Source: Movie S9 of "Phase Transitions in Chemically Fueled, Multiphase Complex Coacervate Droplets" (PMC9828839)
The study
There are no cells. The authors make synthetic coacervate droplets, as models of membraneless organelles, from a short peptide and two polyanions, poly-U RNA (pU) and polystyrene sulfonate (pSS). A carbodiimide fuel briefly activates the peptide so that it binds the polyanions; the activated peptide then hydrolyses back. They study how this cycle affects the arrangement and material properties of the phases.

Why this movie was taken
It appears to belong to the experiments on how liquid the pU phase is. Only a green channel is visible, most likely pU labelled by Cy3-A15; no red pSS signal is shown. Whether these are pU-only droplets or the pU phase of droplets that also contain pSS is unsure, as are the exact mixture and the time after fuel addition. Confocal fluorescence, single panel; the printed clock runs from 0.0 to 24.5 s over 50 frames, about 0.5 s apart. Scale bar 3 µm.

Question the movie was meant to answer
How do the green-labelled droplets behave over these seconds, in shape, position and number, and how quickly does anything change?

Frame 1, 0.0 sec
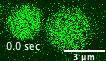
The droplets are synthetic condensates standing in for membraneless organelles: long polyanions held together by a short peptide, with no membrane around them. The carbodiimide fuel turns the peptide's acidic groups into a short-lived activated form with less negative charge, so it can bind and bridge poly-U RNA. Hydrolysis restores the charge and weakens that binding, so the droplets last only while activation keeps pace. The signal is most likely Cy3-A15, a short oligo-A that base-pairs with poly-U, and so reports where the RNA is concentrated. Because pSS is not shown, I cannot tell whether a second phase is present.

The experiment probably asks how liquid this RNA phase is. If two droplets touch, surface tension pulls them into one sphere while viscosity resists, so the speed of rounding reports the material state.

At this moment the RNA sits in two separate, roughly round droplets, about 2.5 and 3 µm across, with a dim gap of a few tenths of a micrometre between them. Their roundness fits a relaxed liquid, but does not prove one. The smaller is somewhat brighter, perhaps because it holds denser RNA or lies better in focus. The grain inside both is probably photon noise, so I would not read it as internal domains.

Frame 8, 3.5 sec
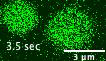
The two RNA droplets have not fused. The smaller one is jostling about, probably by Brownian motion, while the larger stays almost in place. For the first 2 s the smaller slides about half a micrometre along its neighbour's flank without coming closer: the centres stay about 3.3 µm apart and a dim gap of roughly half a micrometre remains. Between 2.0 and 2.5 s it jumps about 0.6 µm away, leaving a gap of nearly a micrometre at 3.5 s. For a droplet this size in water, thermal steps of a few tenths of a micrometre per half second are expected, so no active pull or push is needed. The larger should diffuse only slightly more slowly, so its stillness suggests that it rests on or sticks to the glass.

No bridge of labelled RNA forms, so the droplets probably never touched in this plane; like-charged surfaces could also keep them apart. Without contact, this says nothing yet about viscosity. Neither droplet clearly shrinks or dims, so any loss of peptide binding is too slow to show here.

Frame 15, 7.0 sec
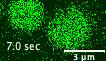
The two RNA droplets stay separate, and the smaller one keeps wandering. It undoes part of its earlier retreat, so the dark gap narrows from roughly 0.9 to 0.6 µm. The path is irregular: the droplet edges closer until 5.0 s, jumps about 0.4 µm back by 5.5 s, then approaches again by 7.0 s. That reversal fits thermal motion rather than steady attraction or flow.

Its steps are about 0.15-0.4 µm, and its net travel about half a micrometre. A free sphere this size in water would typically cover more than a micrometre in 3.5 s, so the droplet is probably slowed by drag near the glass or by a thicker medium, though one short track is weak evidence.

The larger droplet still barely moves, which supports the idea that it is held by the surface. It is not quite uniform: a slightly brighter spot keeps recurring in it, about 0.9 µm from its centre on the side toward its neighbour. Random noise should not return to one place, so RNA is probably denser there. With no bridge between the droplets, fusion has not started and viscosity remains untested. Neither droplet dims or shrinks beyond frame-to-frame noise, though the smaller is partly out of view.

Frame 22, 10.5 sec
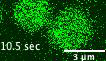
The smaller RNA droplet has closed most of the gap and now sits at, or very near, contact with its neighbour. It moves toward the larger droplet by about 0.4 µm, mostly in one direction, and its jitter has calmed: its steps fall from about 0.3 to 0.1 µm per half second. Heavier drag would do this, probably because the droplet has settled close to the glass or is squeezing solvent from the gap; weak adhesion could too. Slow flow or attraction may bias the approach, but one track cannot separate these. The larger droplet hardly moves, so the approach is nearly all the smaller one's.

The smaller droplet's extra brightness also fades from about 20% to nearly nothing by 9.5-10.5 s, while the two are still separate. Mixing cannot explain that; a shift in height relative to the focal plane could.

By 10.5 s, faint labelled RNA signal appears in the narrow gap. The blur of two edges about a quarter of a micrometre apart would give as much, so it need not be a bridge. Both droplets keep their rounded outlines, with no clear neck, so fusion is not established. A thin film of solvent probably still has to drain, and any charge repulsion be overcome, before the RNA phases join.

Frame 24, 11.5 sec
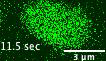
The two RNA droplets fuse, showing that the RNA phase behaves as a liquid on the scale of a second. By 11.0 s, labelled RNA fills the former gap across a neck already about 2 µm wide, so the join formed and widened within about half a second. By 11.5 s the waist has nearly filled, leaving one blunt oval; the end-to-end length has dropped from about 5.8 µm at 10.5 s to 5.0 µm, and the body is about 3 µm wide.

Surface tension probably drives this, because the sharply curved neck pulls RNA and peptide inward and reduces the shared surface. Such quick flow requires peptide–RNA contacts to break and re-form rapidly, and any charge barrier between the droplets was evidently surmountable. The smaller droplet's outer end moves in most, as expected if the larger is held by the glass.

The bright RNA spot of the larger droplet survives the merger and shifts about a quarter of a micrometre toward the former neck, as if carried by the inflow. The two halves are now about equally bright, but they already nearly were just before contact, so this does not report mixing. The body is not yet round, so relaxation is incomplete.

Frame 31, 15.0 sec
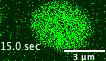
The fused RNA body relaxes toward a sphere, and more slowly than it fused. Its long axis shortens from about 5.0 to 4.3 µm over 3.5 s while the width across it grows from about 3.1 to 3.4 µm, so length-to-width falls from 1.6 to 1.3. The material is flowing from the ends to the sides, as surface tension demands, rather than being lost. The neck closed in about a second because its curvature was sharp. A blunt oval has smaller curvature differences to drive flow, so slowing is expected of a simple viscous liquid and needs no stiffening. Drag or wetting at the glass could add to it.

The end contributed by the smaller droplet still makes most of the retreat, while the opposite end hardly moves, again suggesting a held partner. Rounding over a few seconds at this size roughly implies a viscosity-to-tension ratio of order a second per micrometre, far slower than water, although in some condensates slow stress relaxation also sets the fusion time (PMC8514506).

The brighter spot near one edge persists and is the one the larger droplet already carried, so it is neither photon noise nor a product of the merger; it is probably a small RNA-dense region. The droplet shows no clear sign of dissolving.

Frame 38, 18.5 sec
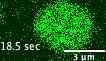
The fused RNA droplet has nearly stopped changing shape. Its long axis stays near 4.2-4.3 µm, while its width creeps from about 3.4 to 3.5 µm, a change barely above edge noise. Surface tension drives flow less and less as curvature evens out, so a simple liquid should creep toward roundness. The lingering elongation could also mean that the droplet wets or sticks to the glass, or that its RNA-peptide network resists further flow. One droplet, with its upper margin near the edge of view, cannot decide.

Both ends shift together by about 0.2 µm, away from where the smaller droplet came, so the droplet drifts slightly as a unit, or the stage does. This mildly weakens my earlier idea of firm anchoring.

The brighter spot is hard to see at some single moments, such as 16.0 s, but stays in the same part of the droplet when neighbouring moments are averaged, and it drifts along with the body. It therefore belongs to the droplet, which supports a lasting RNA-dense region rather than noise or a fault of the optics. The droplet neither shrinks nor clearly dims, so fuel-limited dissolution is still not visible.

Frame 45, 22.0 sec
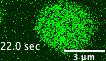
The fused RNA droplet holds its shape, with its long axis near 4.2 µm and its width near 3.5 µm, a length-to-width ratio of about 1.2. This plateau now says more than it did at 18.5 s. Slowing alone fits a simple liquid, but one that lost more than half its excess elongation between 11.5 and 15.0 s should keep losing a similar fraction. Instead, the ratio crept only from about 1.27 to 1.20 over the last 7 s and is level since about 19 s. Pinning or wetting at the glass, or some elasticity in the RNA-peptide network, therefore becomes more likely, although the upper margin lies so close to the edge of view that the true width is less certain.

The brighter spot near the lower edge stays in the same part of the droplet. In a medium this viscous, a small dense clump would hardly move in seconds, so it need not be anchored. Since it predates the merger, it is not RNA left unmixed by the merger.

The droplet does not clearly shrink or dim, so peptide binding still sustains it.

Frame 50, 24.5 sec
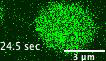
The fused RNA droplet ends the movie essentially unchanged, still about 4.2 by 3.5 µm and without clear dimming. Peptide activation therefore still supports RNA binding, and any fuel-limited decay takes longer than this recording.

The droplet's size bears on why rounding stalled. Two free spheres of about 2.4 and 3.1 µm should merge into one about 3.5 µm across, cutting the visible area by nearly a fifth; here it fell by only about 5%. Flattening by wetting on the glass would explain both the excess area and the lasting oval, so I now favour it over elasticity. Optical sections that missed the original droplets' widest planes could also produce the mismatch.

The brighter spot near the lower edge is still there. It sat in the larger droplet from the first seconds and came through fusion, so a small RNA-dense region is likely, though its nature is unknown. Faint signal at the far margin may be another droplet, and it hardly approaches.

Overall, one pair of RNA droplets stayed apart for about 10 s, coalesced within about 1 s, and relaxed over several more: viscous liquid behaviour, probably limited finally by the surface.

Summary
The droplets are membraneless condensates in which a fuel-activated peptide, its negative charge reduced, bridges poly-U RNA. Activation must outpace hydrolysis for them to last. The signal, most likely Cy3-A15 paired to poly-U, marks where RNA is concentrated.

From 0.0 to about 7 s, two RNA droplets about 2.4 and 3.1 µm across stay separate. The smaller wanders, probably by Brownian motion slowed by drag, while the larger barely moves, perhaps held by the glass. After 7 s the smaller's jitter falls to about a third, and it creeps in to close the gap by 10.5 s. By 11.0 s labelled RNA spans a neck about 2 µm wide, and by 11.5 s the pair forms one blunt oval about 5.0 µm long and 3 µm wide. Surface tension probably drives this merger, and the peptide–RNA contacts must rearrange quickly enough to let the material flow. The body shortens to about 4.3 µm and widens to 3.4 µm by 15.0 s, creeps a little rounder until about 19 s, then holds near 4.2 by 3.5 µm through 24.5 s. It neither clearly shrinks nor dims, so any fuel-limited decay is too slow to see here.

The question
The movie answers the question partly. It clearly shows that two labelled droplets become one: they are separate at 0.0 and 7.0 s, nearly or just touching at 10.5 s, and joined by 11.0–11.5 s. The smaller droplet moves by tenths of a micrometre per half second before contact, the neck fills within about a second, and rounding takes several seconds more. The RNA-rich material therefore flows as a viscous liquid.

The final state is less clear. From about 19 to 24.5 s the droplet stays slightly oval, with a length-to-width ratio near 1.2, which could reflect wetting, pinning or elasticity. One event, half-second sampling and a cropped upper margin allow only a rough viscosity-to-tension estimate. Without a pSS signal, the movie cannot show whether another phase affects fusion.

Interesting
1. The fused RNA droplet stops rounding while still about 4.2 by 3.5 µm, larger in profile than two free spheres should produce. It may be flattening on the glass, or its RNA network may resist flow. I am fairly sure of the plateau, unsure of the cause. Z-stacks and fusions on passivated glass or in optical traps would separate these.

2. The droplets spend about ten seconds within roughly a micrometre of each other before fusing, and the smaller one calms just before contact. Charge repulsion or a slowly draining solvent film might delay coalescence, but they may simply not have met; confidence is low. Many encounters, timed at different salt and fuel levels with faster imaging, would test this.

3. One brighter spot sits in the larger droplet from the first seconds, survives fusion and drifts with the fused body. I am fairly sure it is real, but not what it is: an RNA-dense clump, a trapped second phase or a dye aggregate. Imaging pSS alongside, plus FRAP in the spot, would tell. The smaller droplet's extra brightness is a separate matter: it faded before contact, so it probably reflects focus and gives no measure of mixing.

